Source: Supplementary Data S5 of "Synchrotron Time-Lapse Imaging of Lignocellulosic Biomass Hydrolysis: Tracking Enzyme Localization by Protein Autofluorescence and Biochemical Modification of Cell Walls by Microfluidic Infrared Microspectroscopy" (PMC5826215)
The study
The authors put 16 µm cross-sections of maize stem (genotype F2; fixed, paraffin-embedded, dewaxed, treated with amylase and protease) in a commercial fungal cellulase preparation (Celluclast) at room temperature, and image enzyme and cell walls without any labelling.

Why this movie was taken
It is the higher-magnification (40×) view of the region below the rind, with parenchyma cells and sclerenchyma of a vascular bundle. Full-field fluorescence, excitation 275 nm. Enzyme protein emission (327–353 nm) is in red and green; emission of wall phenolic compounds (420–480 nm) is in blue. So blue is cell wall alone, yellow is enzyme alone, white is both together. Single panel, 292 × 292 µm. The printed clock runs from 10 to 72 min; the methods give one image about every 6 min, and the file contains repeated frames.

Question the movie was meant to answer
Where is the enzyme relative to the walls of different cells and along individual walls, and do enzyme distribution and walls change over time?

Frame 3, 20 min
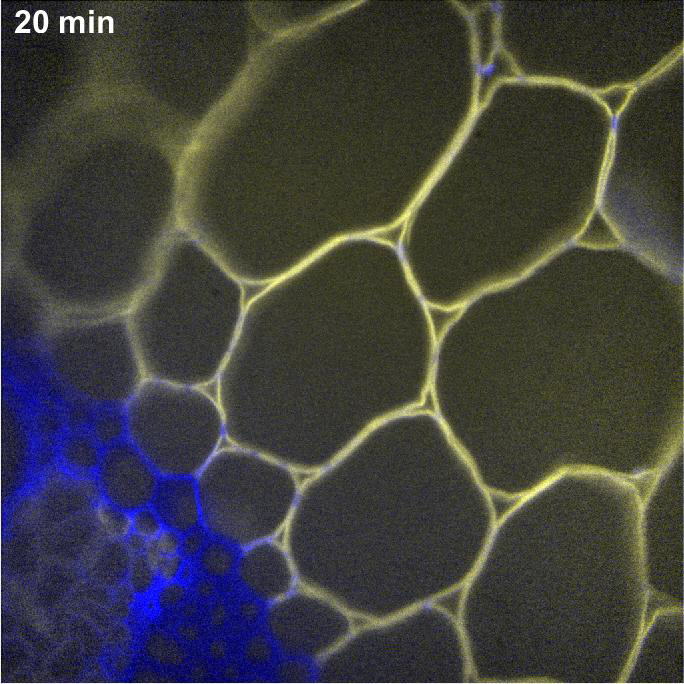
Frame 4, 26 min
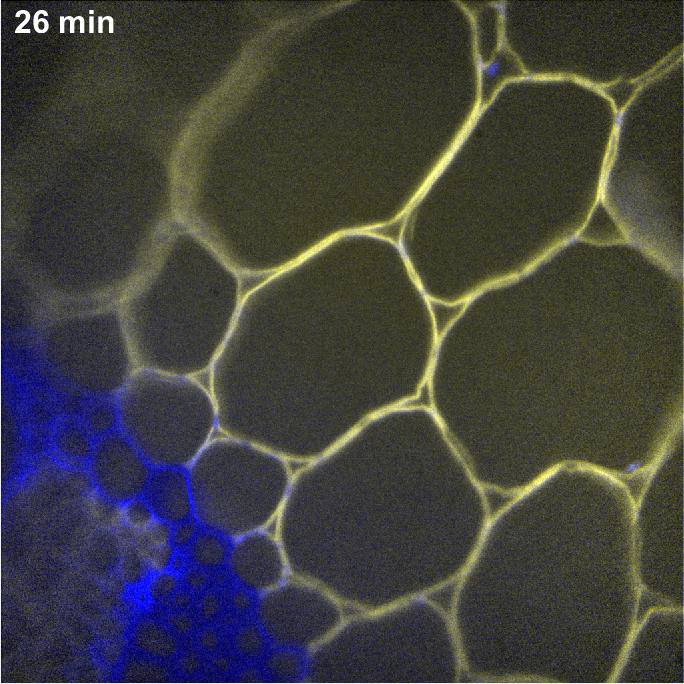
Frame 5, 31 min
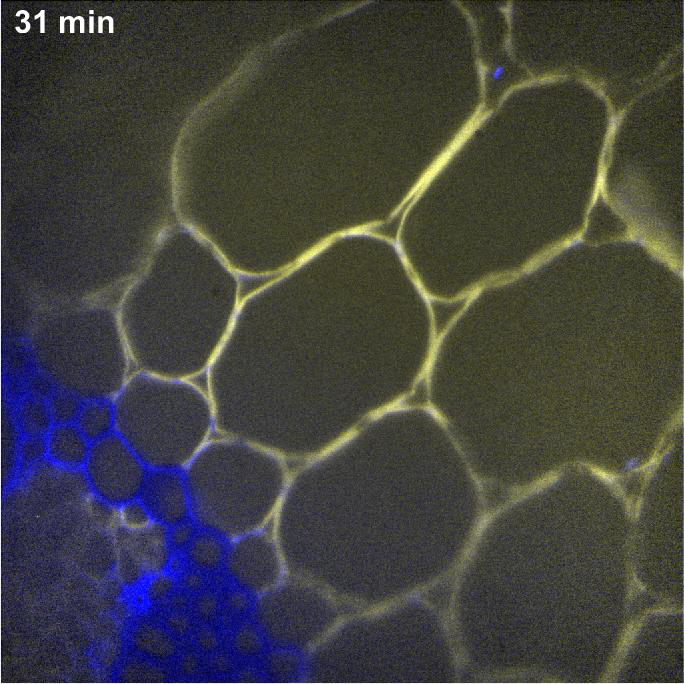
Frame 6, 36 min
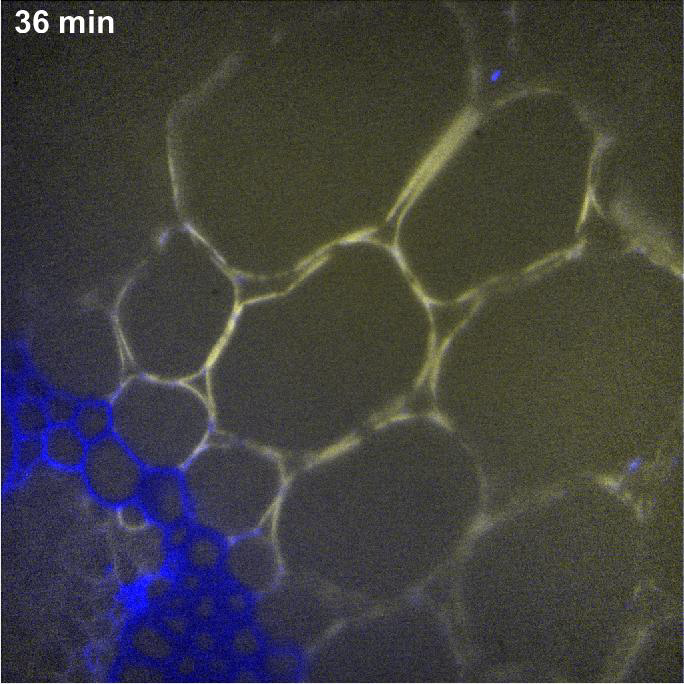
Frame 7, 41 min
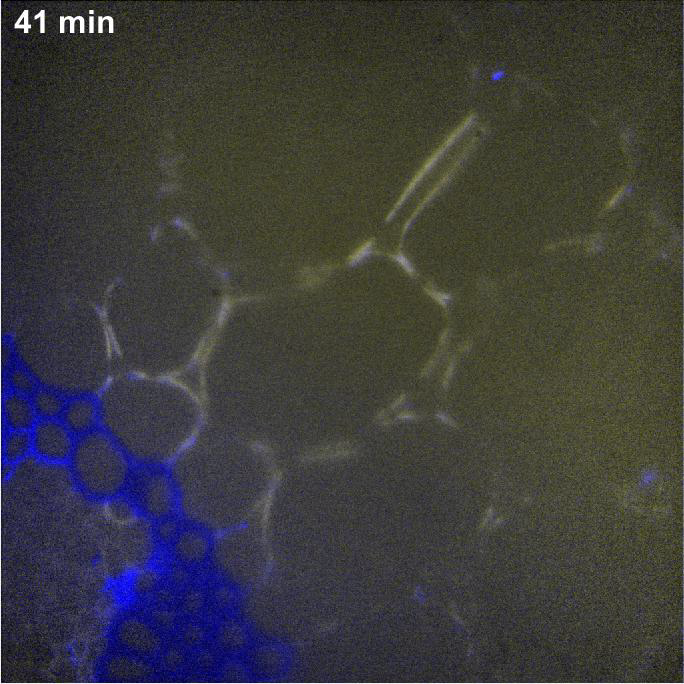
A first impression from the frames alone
Adjoining cell walls come apart along their shared middle layer while both still carry enzyme. Frames: the long wall broadens and looks streaked at 36 min. At 41 min it is two parallel enzyme-bearing strands 8-9 µm apart, and at 46 min one strand has swung to a new angle while the other is hardly visible. Adjoining plant cells are held together by a pectin-rich middle lamella, with ferulates also involved in grasses. Inference: adhesion failed before the cellulose-rich layers were consumed, either through side activities in Celluclast or through stress from neighbouring breaks. Cell separation would then add new enzyme-accessible faces midway through digestion.

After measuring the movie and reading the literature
Some digested plant cell walls split before vanishing
In a maize stem slice treated with a fungal cellulase mix, about a third of the measurable walls between neighbouring cells split lengthwise into two enzyme-coated strands before disappearing, an event the authors themselves report and picture.

Three tests that the claim needs cannot be run here: a z-stack, an enzyme-free time-lapse and a label for the middle lamella, the layer that glues neighbouring plant cells together. The file is 13 unique frames replayed, so it is one section.

Within those limits the observation is real. Profiles across the named wall show one line about 4.2 µm wide at 26 min. At 31 min its lower end, beside an intercellular space, is two lines 2.9-3.5 µm apart; at 41 min two strands stand 8-9 µm apart with an empty gap in the lower half. Enzyme and wall signals lie together on both. At 46 min the left strand has turned by about 28° and moved about 16 µm, while the faint right one has stayed. A stricter test on the middle of the wall passes only at 41 min, so the early stage rests on the lower end.

Among 16 interior parenchyma walls, 5 doubled at 31-41 min, 4 of them convincingly by eye; 3 gave weak hits and 8 never doubled. The same test on the first four frames gave 2 doubles in 256 readings. Splitting is therefore one route of wall loss in this field, not the general one: some walls broke cross-wise or faded instead.

The reader's own refutation, two edges of one tilted wall, is a fair worry in a 16 µm section, and the filled 8 µm band at 36 min suggests some tilt. The empty gap, lower ends leading to two different cells and independent movement favour two walls peeling apart.

The explanation offered goes further than the data. That the middle lamella failed is inferred from the gap joining an intercellular space, yet only 3 of 5 split walls open at an end. The named wall begins to split near maximum signal (red 865 to 920, blue 494 to 492), but these are protein and phenolics, not cellulose. The preparation has strong arabinoxylanase activity, while pectinase and feruloyl esterase are not listed. Mechanical pull is not excluded. New enzyme-accessible faces find no support, since enzyme signal falls as the wall opens. At 10x, S2 is suggestive and S3 ambiguous.

The source paper already reports the event: its abstract says adjacent cells were separated, its Results that adjacent walls started to dissociate after 30 min, and Figure 13D shows this strand pair. What is left is a measurement and a count. Pectin's role in adhesion is known background.

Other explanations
(1) One tilted or folded wall whose upper and lower edges look like two lines (about 8% for the named wall, higher for wall 19). For: 16 µm section, full-field image, filled 8 µm band at 36 min, so ribbons probably do tilt in depth. Against: empty gap, lower ends running to two cells, independent movement. Only a z-stack would settle it. (2) Hollowing of the wall centre without separation (about 3%): strands reach 8-9 µm apart from a 4 µm wall. (3) Misregistration, focus or looping artefact (about 1%): red and blue agree to about 1 µm, frames are unique, only 2 of 256 early readings double. (4) Cause, left open: adhesion loss by xylanase or an unassayed activity versus pull from breaking neighbours; the left strand's lower end was already breaking at 31 min, which favours some pull.

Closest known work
PMC5826215 (opened, the source) is nearest: same event, stated and pictured. Left as new: widths, timing and the 5 of 16 count. PMC4500915 (opened by search terms): pectin-rich middle lamella and cell corners hold plant cells together; background, not cellulase digestion. PMC6322575 (abstract only): pectin loss precedes cell separation in sugarcane root aerenchyma; developmental. PMC6874820 (opened by search terms), PMC7154748 (opened by search terms) and PMC12142349 (opened by search terms): digestion imaging of sorghum straw, corn stover particles and spruce; no passage on adjoining walls separating found.

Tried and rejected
First double-peak count over 33 walls: false doubles at corners and edges; replaced by the stricter count of a check. A general zip-like opening from intercellular spaces: only 3 of 5 split walls fit. Splitting as the general route of wall loss: 8 of 16 walls never doubled. Support from S3: yellow and blue lines may be misregistered. Splitting boosting enzyme binding: signal falls. Repetition within the file: only looped copies.

